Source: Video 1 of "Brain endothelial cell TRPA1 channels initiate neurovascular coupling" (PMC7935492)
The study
The authors isolate small vessels from adult mouse brain, a parenchymal arteriole with its attached capillaries, mount them on glass pipettes and pressurize them. They puff drugs from a micropipette onto the capillary ends and measure the diameter of the upstream arteriole, to test what TRPA1 channels in capillary endothelial cells do.

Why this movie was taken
It is a control for the puffing method. Instead of a drug, the pipette ejects artificial cerebrospinal fluid with 1% (w/v) Evans Blue, a dye that shows where the ejected fluid goes. The view is a single greyscale panel with no fluorescent marker. The preparation has a parenchymal arteriole, a post-arteriole transitional segment and capillaries, whose outermost tips are pinned down; the frames carry no labels for these parts. Mouse genotype is not stated for this movie. Dye is applied after 10 s; the printed clock runs from 00:00 to 00:30 (read as min:s). Scale bar 100 µm.

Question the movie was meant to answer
When fluid is ejected from the micropipette at the capillary ends, where does it go and which parts of the preparation does it reach?

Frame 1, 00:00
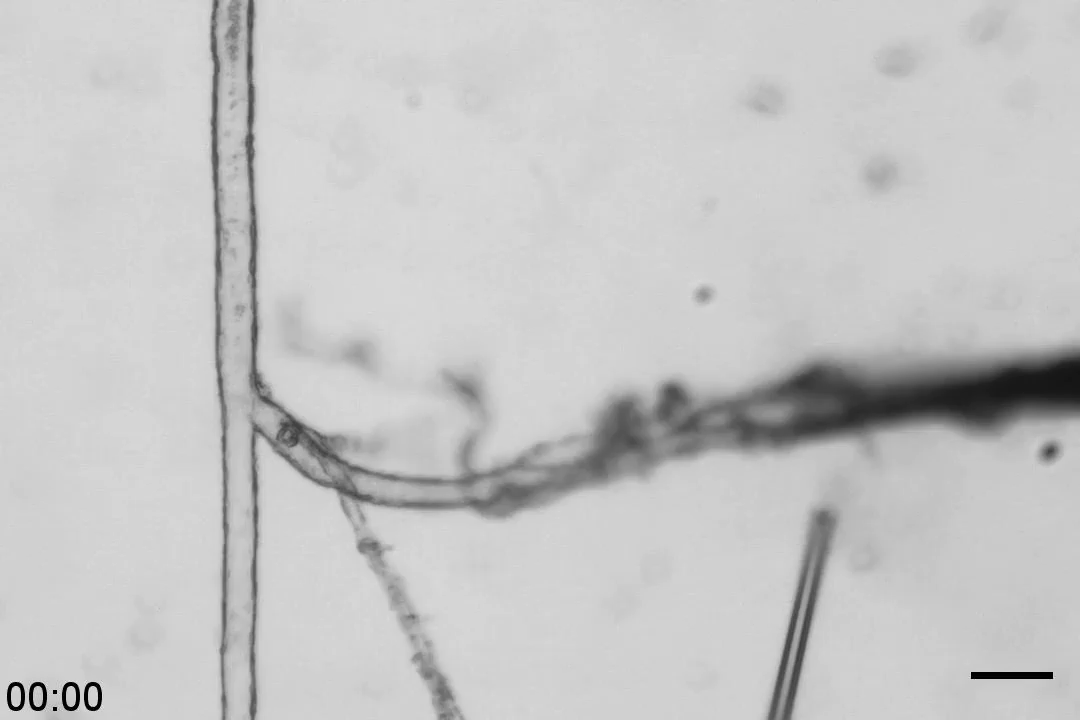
This preparation isolates the route by which brain capillaries can signal to the vessel that feeds them. The long, straight vessel is most likely the parenchymal arteriole, whose smooth muscle sets its diameter. The branch leaving its side is probably the post-arteriole transitional segment, leading into a tangle of thin capillaries whose far ends are held beneath the dark, out-of-focus pipette. In other preparations of this kind, pressurizing the arteriole pressurizes the whole tree and makes arteriolar muscle constrict, and stimulated capillary endothelium sends a signal upstream that relaxes it (PMC8414797). A drug puffed on the capillaries tests that signal only if it does not reach the arteriole directly, so Evans Blue in artificial cerebrospinal fluid will trace the ejected fluid by absorbing light.

At 00:00 the system is at rest before ejection. The arteriole is open, about 44 µm wide between its walls on one side of the branch and 37 µm on the other, with no local constriction; one frame cannot show how much myogenic tone it holds. The ejection pipette points at the capillaries from about 100 µm away, while the arteriole lies roughly 700 µm from its tip. The bath around the vessels is clear, except for a very faint haze at the tip and weak shading leading from it away from the arteriole, probably slight dye leakage. The grainy second branch is probably another side vessel; its patency is unclear.

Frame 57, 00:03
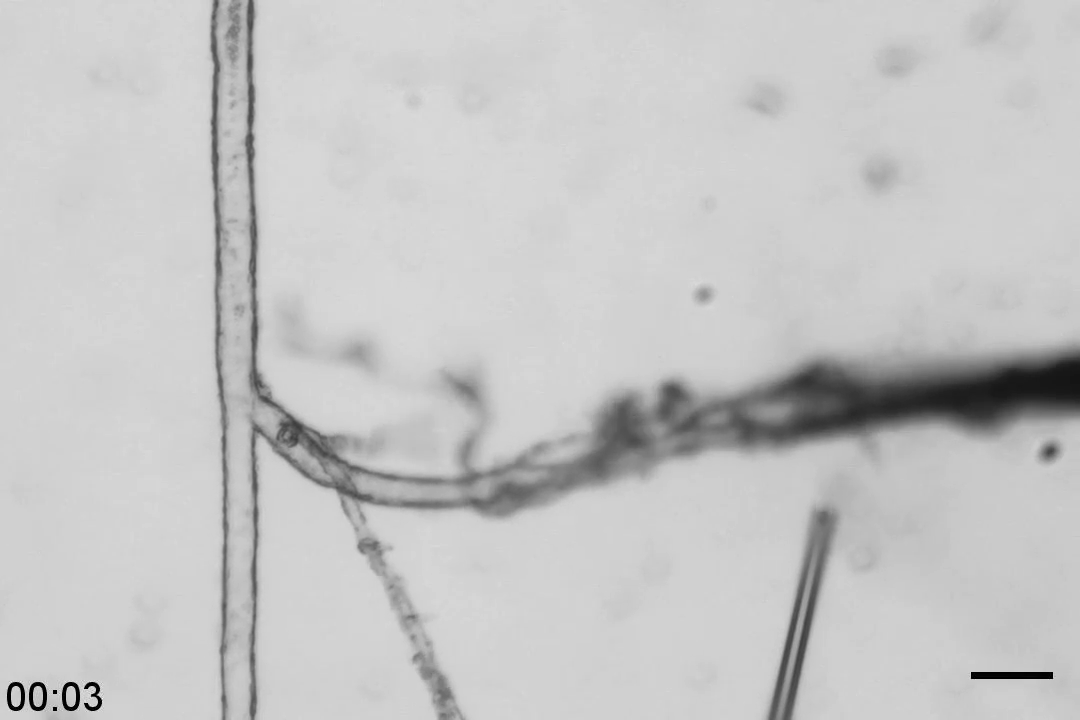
The arteriole stays at rest through these three seconds, before the scheduled ejection, while its attached capillaries sway passively. The arteriole keeps the same width to within half a micrometre, so no constriction or dilation is visible. The transitional segment and capillary tangle bob sideways by a few micrometres several times a second, and a loose strand beside the transitional segment swings further; neither the arteriole's walls nor the pinning pipette join in, so something in the bath, probably pulsing superfusion, is rocking the free tissue. Steady arteriolar diameter is the baseline against which a relayed response would be judged, although three seconds is too short to rule out slow vasomotion and cannot tell whether the muscle holds myogenic tone or is relaxed.

The faint haze just beyond the ejection pipette persists and continues as a weak trail into the bath, away from the arteriole, which makes a small, continuous leak of Evans Blue likely and shows which way the bath flows. No dye extends to the transitional segment or arteriole. Whether trace amounts already touch the capillary ends cannot be told, because the tissue and overlying pipette there are dark.

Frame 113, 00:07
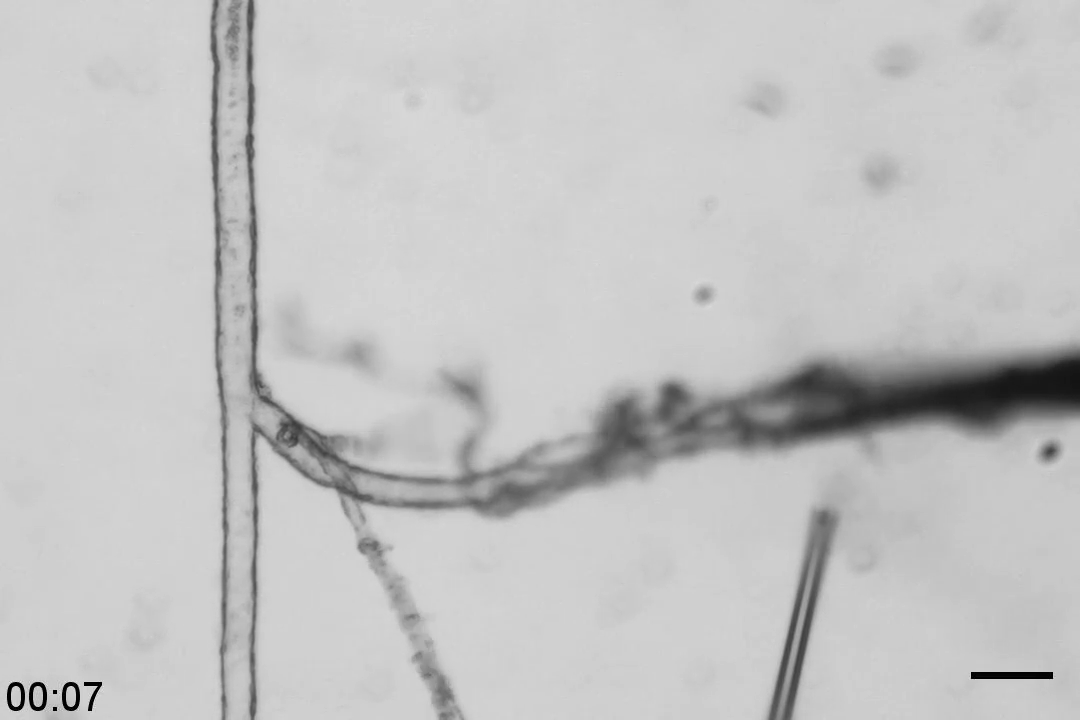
The arteriole remains at rest, with ejection still about three seconds away. It holds the same diameter along its visible length, so the resting baseline now covers seven seconds. The transitional segment, capillaries and loose strand keep swaying by the same small amounts several times a second without a net shift, which points to a steady, pulsing bath rather than to contraction. The arteriole's stability does not reveal whether its smooth muscle is tonically contracted, because a toned vessel and a passive one can both look steady over so short a time.

The faint haze at the ejection pipette and its trail away from the arteriole waver slightly but neither darken steadily nor spread toward the transitional segment or arteriole. If the pipette is leaking Evans Blue, the bath probably carries the dye off about as fast as it escapes. The bath beside the arteriole therefore has no visible dye before the puff, although traces too dilute to absorb noticeable light would be missed.

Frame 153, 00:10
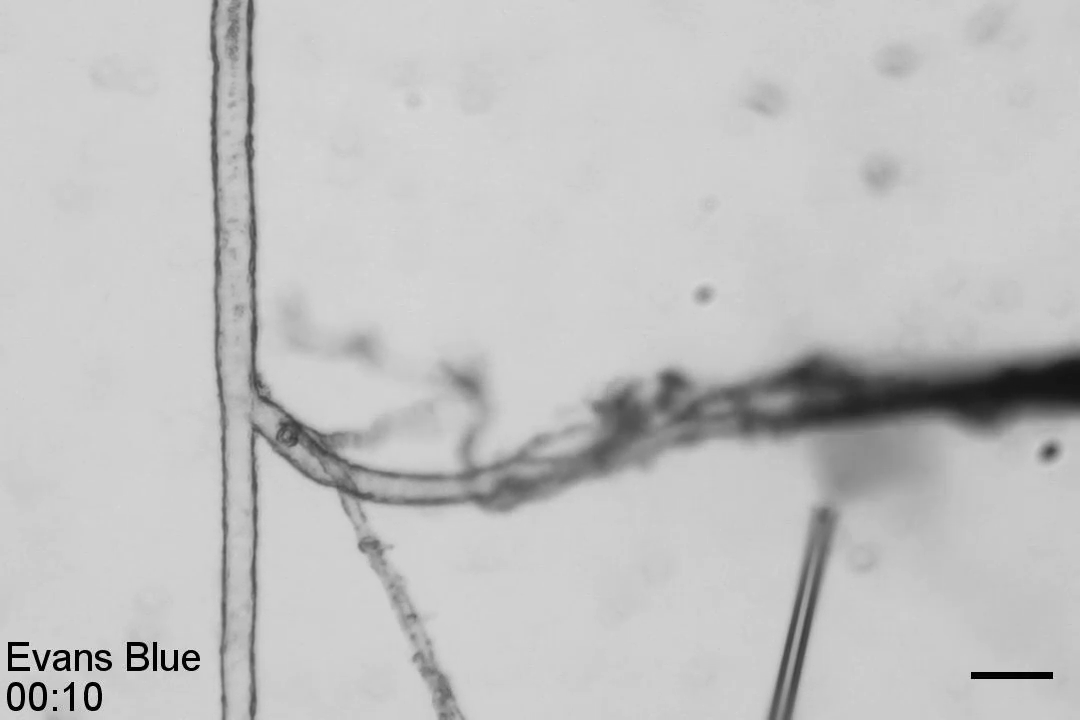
Ejection has begun, and the fluid is being delivered to the outermost capillary ends. In less than half a second, Evans Blue has crossed the roughly 100 µm gap from the pipette tip to the lower edge of the dark capillary ends and pinning pipette. Diffusion alone would take many seconds over that distance, so the pressure pulse is driving the flow. The cloud fans mostly away from the arteriole, the same way as the faint leak trail before the puff, so bath flow probably carries it, perhaps helped by the pipette's angle. Dye contact with the capillary endothelium is likely, but the dark tissue and pipette hide it.

The transitional segment and arteriole, the latter nearly 700 µm from the cloud, show no dye beside them. The arteriole's diameter is unchanged, but this is too early to judge a response: in a similar preparation, capillary stimulation dilated the arteriole after about five seconds (PMC8414797). The capillaries and the loose strand beside the transitional segment sway as they did before the puff, so the ejection itself is not what moves them.

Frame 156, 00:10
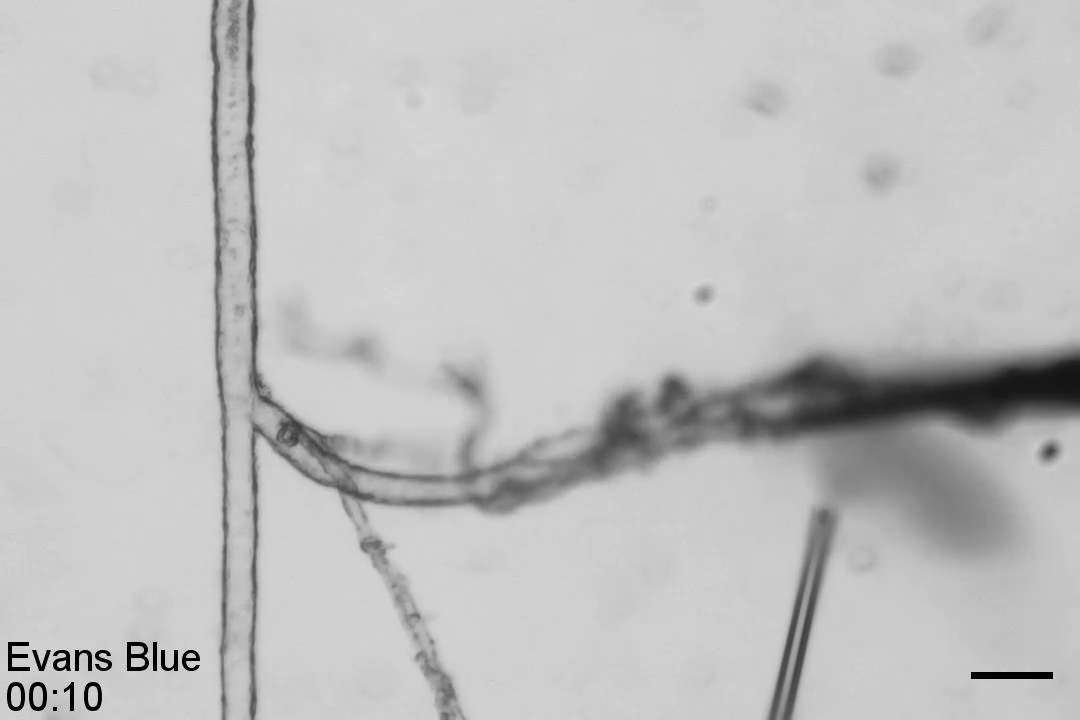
The ejected fluid meets the outermost capillary ends and is then swept away from the arteriole. Within a fraction of a second, the Evans Blue cloud lengthens from a compact patch into a curved plume. It rises from the ejection pipette to the lower edge of the capillary ends, then bends back into the bath, its front now about 250 µm from the tip. Because the plume turns away from the direction in which the pipette points, pipette angle alone cannot explain its course. Bath flow, deflection off the pinned tissue and pipette, or both are more likely, and the leak trail before the puff already ran this way.

The plume's arteriole-facing edge has hardly advanced and remains nearly 700 µm from the arteriole, with no visible dye at the transitional segment. Exposure therefore looks confined to the distal capillary region, although contact with individual endothelial cells remains hidden. The arteriole keeps its diameter, but too little time has passed to judge a response.

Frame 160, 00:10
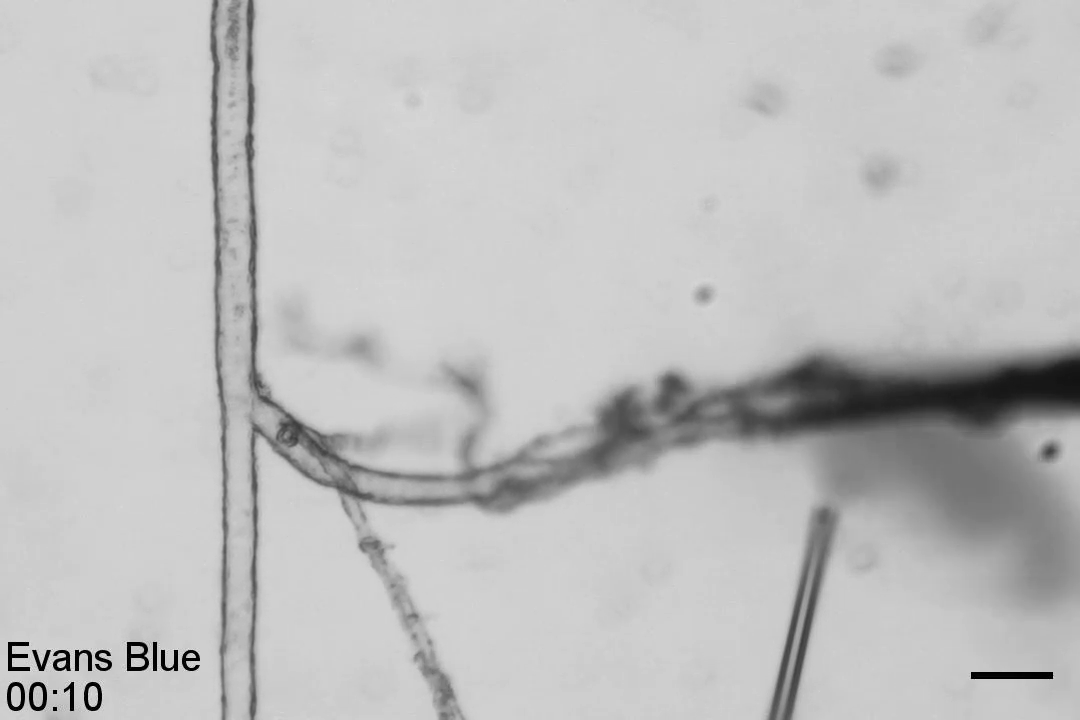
Ejection continues to feed the region just below the outermost capillary ends while the bath carries the fluid away from the arteriole. The Evans Blue plume stays connected to the pipette tip, and its front lengthens from about 250 to 340 µm away within about 0.3 s. The advance is uneven: the front first hesitates and swings toward the tissue, then runs outward, leaving a lobed tail. The loose strand beside the transitional segment lifts and falls over the same moments, as it did before the puff. This strengthens the case for a pulsing bath flow, possibly from the perfusion pump, although deflection off the tissue may still contribute.

The dense plume's arteriole-facing edge holds its place, almost 700 µm from the arteriole, though a barely visible shade begins to show on its arteriole side. No dye is visible beside the transitional segment or across the capillaries on their far side. The arteriole keeps its calibre, but well under a second is too short to exclude a relayed response.

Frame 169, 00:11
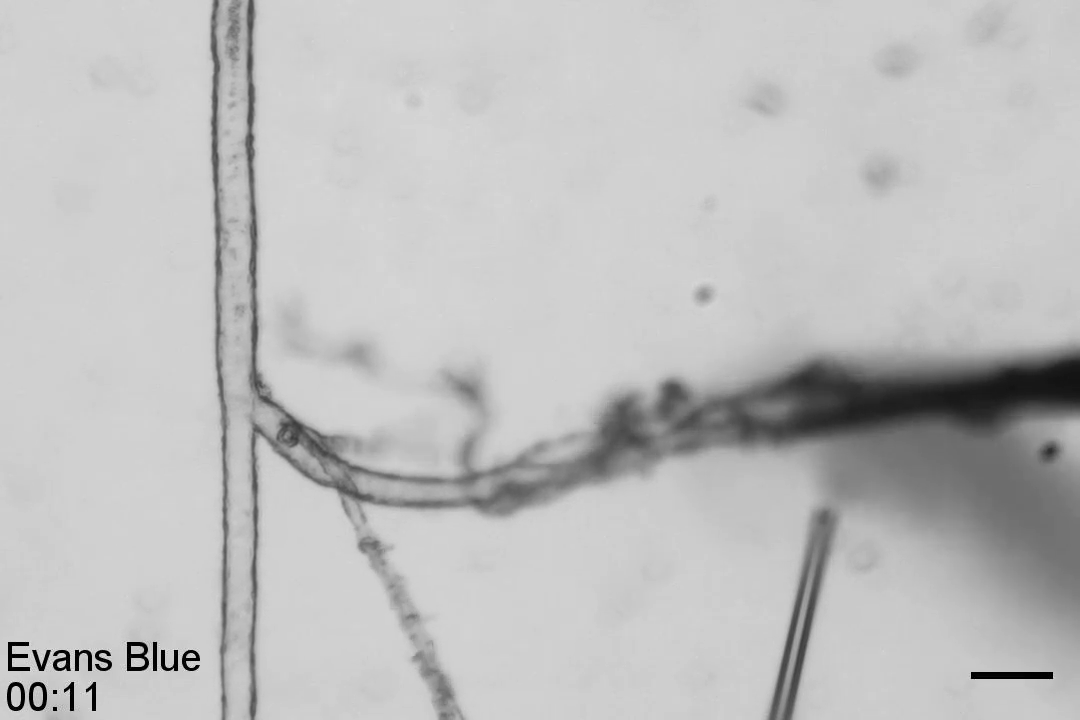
The ejected fluid now takes two routes: most streams outward past the outermost capillary ends, but a dilute part spreads the other way, toward the arteriole. Ejection still supplies dense Evans Blue from the pipette tip, and the bath carries it outward as fast as it arrives; its front has left the field, so its full reach can no longer be measured. The dense plume flips between a lobed and a smooth outline several times, so the distal capillaries are probably bathed in pulses. The loose strand keeps swaying, consistent with a pulsing bath flow.

The dense plume's arteriole-facing edge stays nearly 700 µm from the arteriole, but a faint, rounded cloud grows from it over this half second and ends about 535 µm from the arteriole. Because it advances against the main stream, it probably lies in slower fluid at another depth. The first trace of shading also appears on the capillaries' far side. The bath beside the transitional segment stays clear. The arteriole's diameter is unchanged, though less than a second and a half of ejection is too brief to rule out a relayed response.

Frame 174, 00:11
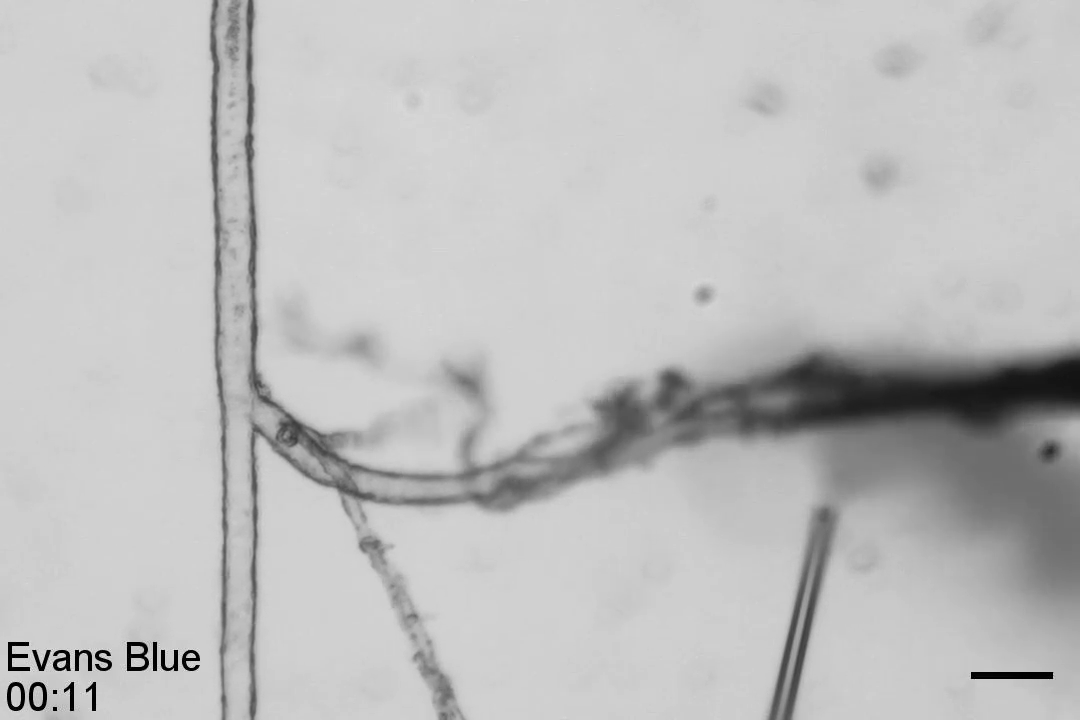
The ejected fluid flows past the outermost capillary ends in pulses. The Evans Blue plume switches within fractions of a second between a smooth band and a scalloped one, then returns to lobes, while staying attached to the pipette tip. The loose strand swings up and down over the same moments, again pointing to a pulsing bath flow. The distal capillaries therefore probably receive a fluctuating concentration.

A haze on the far side of the capillaries, just upstream of the dark tissue, more than doubles in darkness over this third of a second, and it grows through successive pulses rather than with one phase. Some dye is therefore probably slipping over, under or between these vessels. It and the faint cloud on the near side stop more than 500 µm from the arteriole, and no dye is visible along the transitional segment. The arteriole keeps its diameter.

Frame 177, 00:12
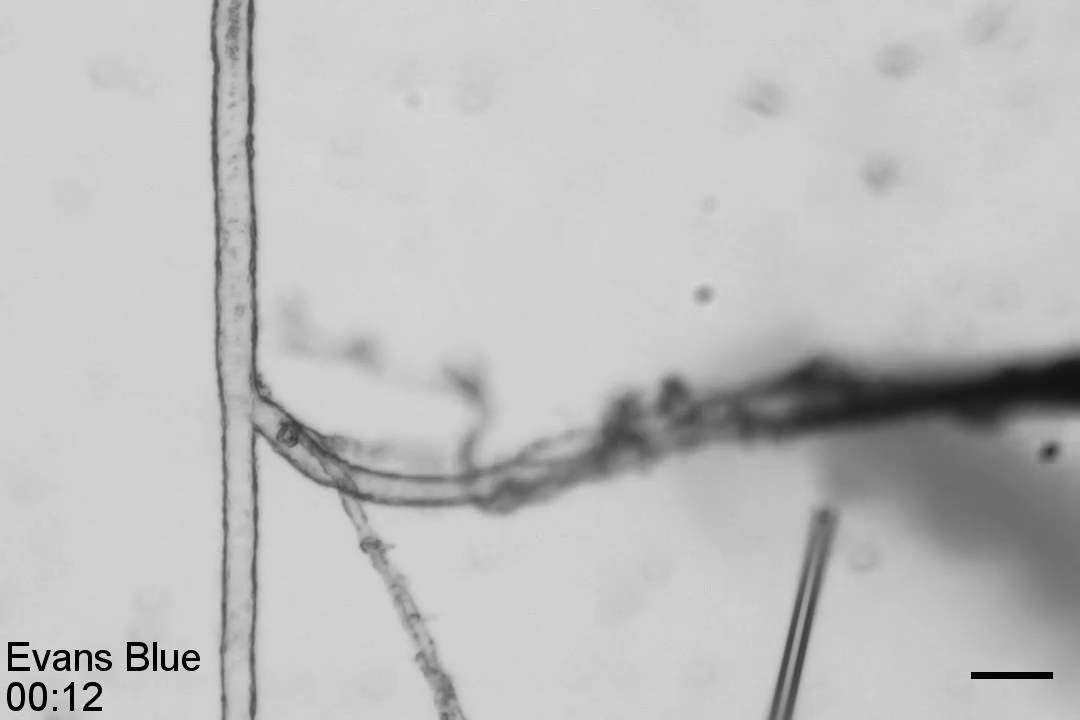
Ejection continues to bathe the outermost capillary ends, and the bath carries the Evans Blue stream away from the arteriole. Within a fraction of a second the lobed plume smooths into a broad, slanting band that is still fed from the pipette tip. The loose strand drops back toward the transitional segment over the same interval, which again fits a pulsing bath flow. Farther out, a clear wedge separates the band from the pinning pipette. The stream therefore seems to meet the tissue over a limited stretch and then leave it, rather than coating everything downstream.

The faint haze on the far side of the capillaries persists without growing. This makes slight dye spread around or between them more plausible, but out-of-focus tissue could also contribute. The weak shading on the near side still ends roughly 500 µm from the arteriole. No dye is visible along the transitional segment, and the arteriole keeps its diameter about two seconds into ejection, still too early to exclude a slow relayed response.

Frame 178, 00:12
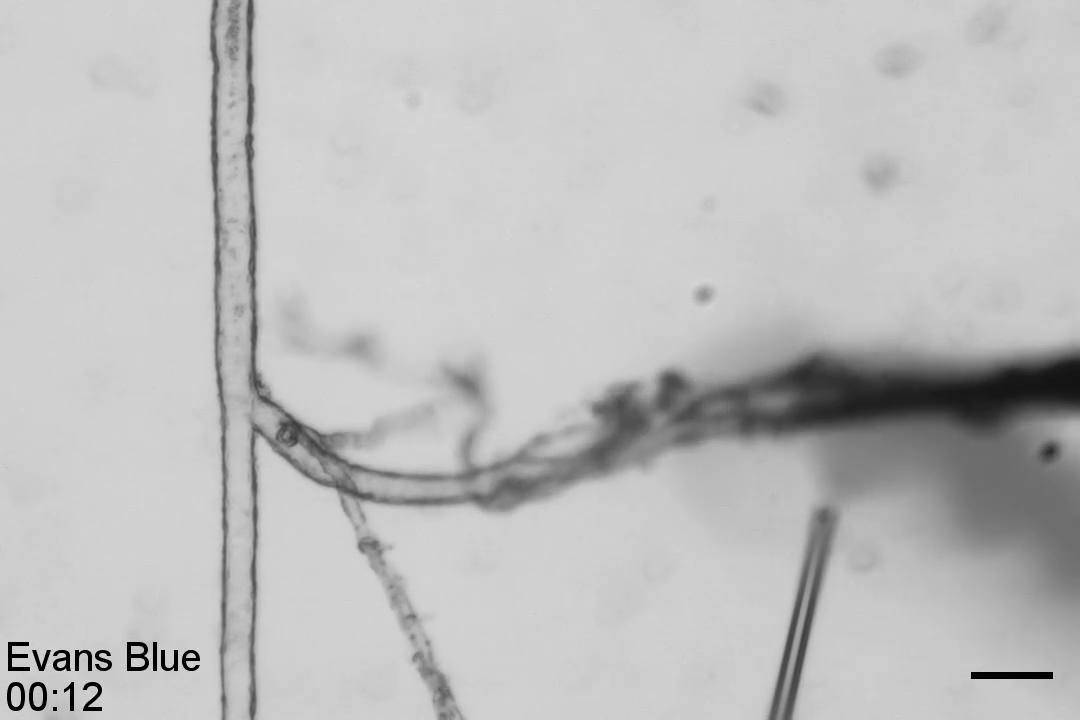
The bath flow swings the ejected stream back up against the outermost capillary ends. Evans Blue still leaves the pipette tip without a break, but the smooth, slanting band of the last frame now runs as a narrower neck along the lower edge of the dark tissue, then drops into a broad lobe farther out. The loose strand lifts away from the transitional segment over the same interval, as in earlier swings, so the smooth and lobed forms probably reflect phases of a pulsing bath flow rather than changes in ejection.

The capillary tangle flexes with the strand by a few micrometres, as it has since before the puff. This looks like passive bending, because the tangle shifts without evident narrowing.

The far-side haze is somewhat darker, which makes limited dye spread around the capillaries more plausible, although one swing alone could account for this step. No dye is visible beside the transitional segment or arteriole, and the arteriole keeps its diameter.

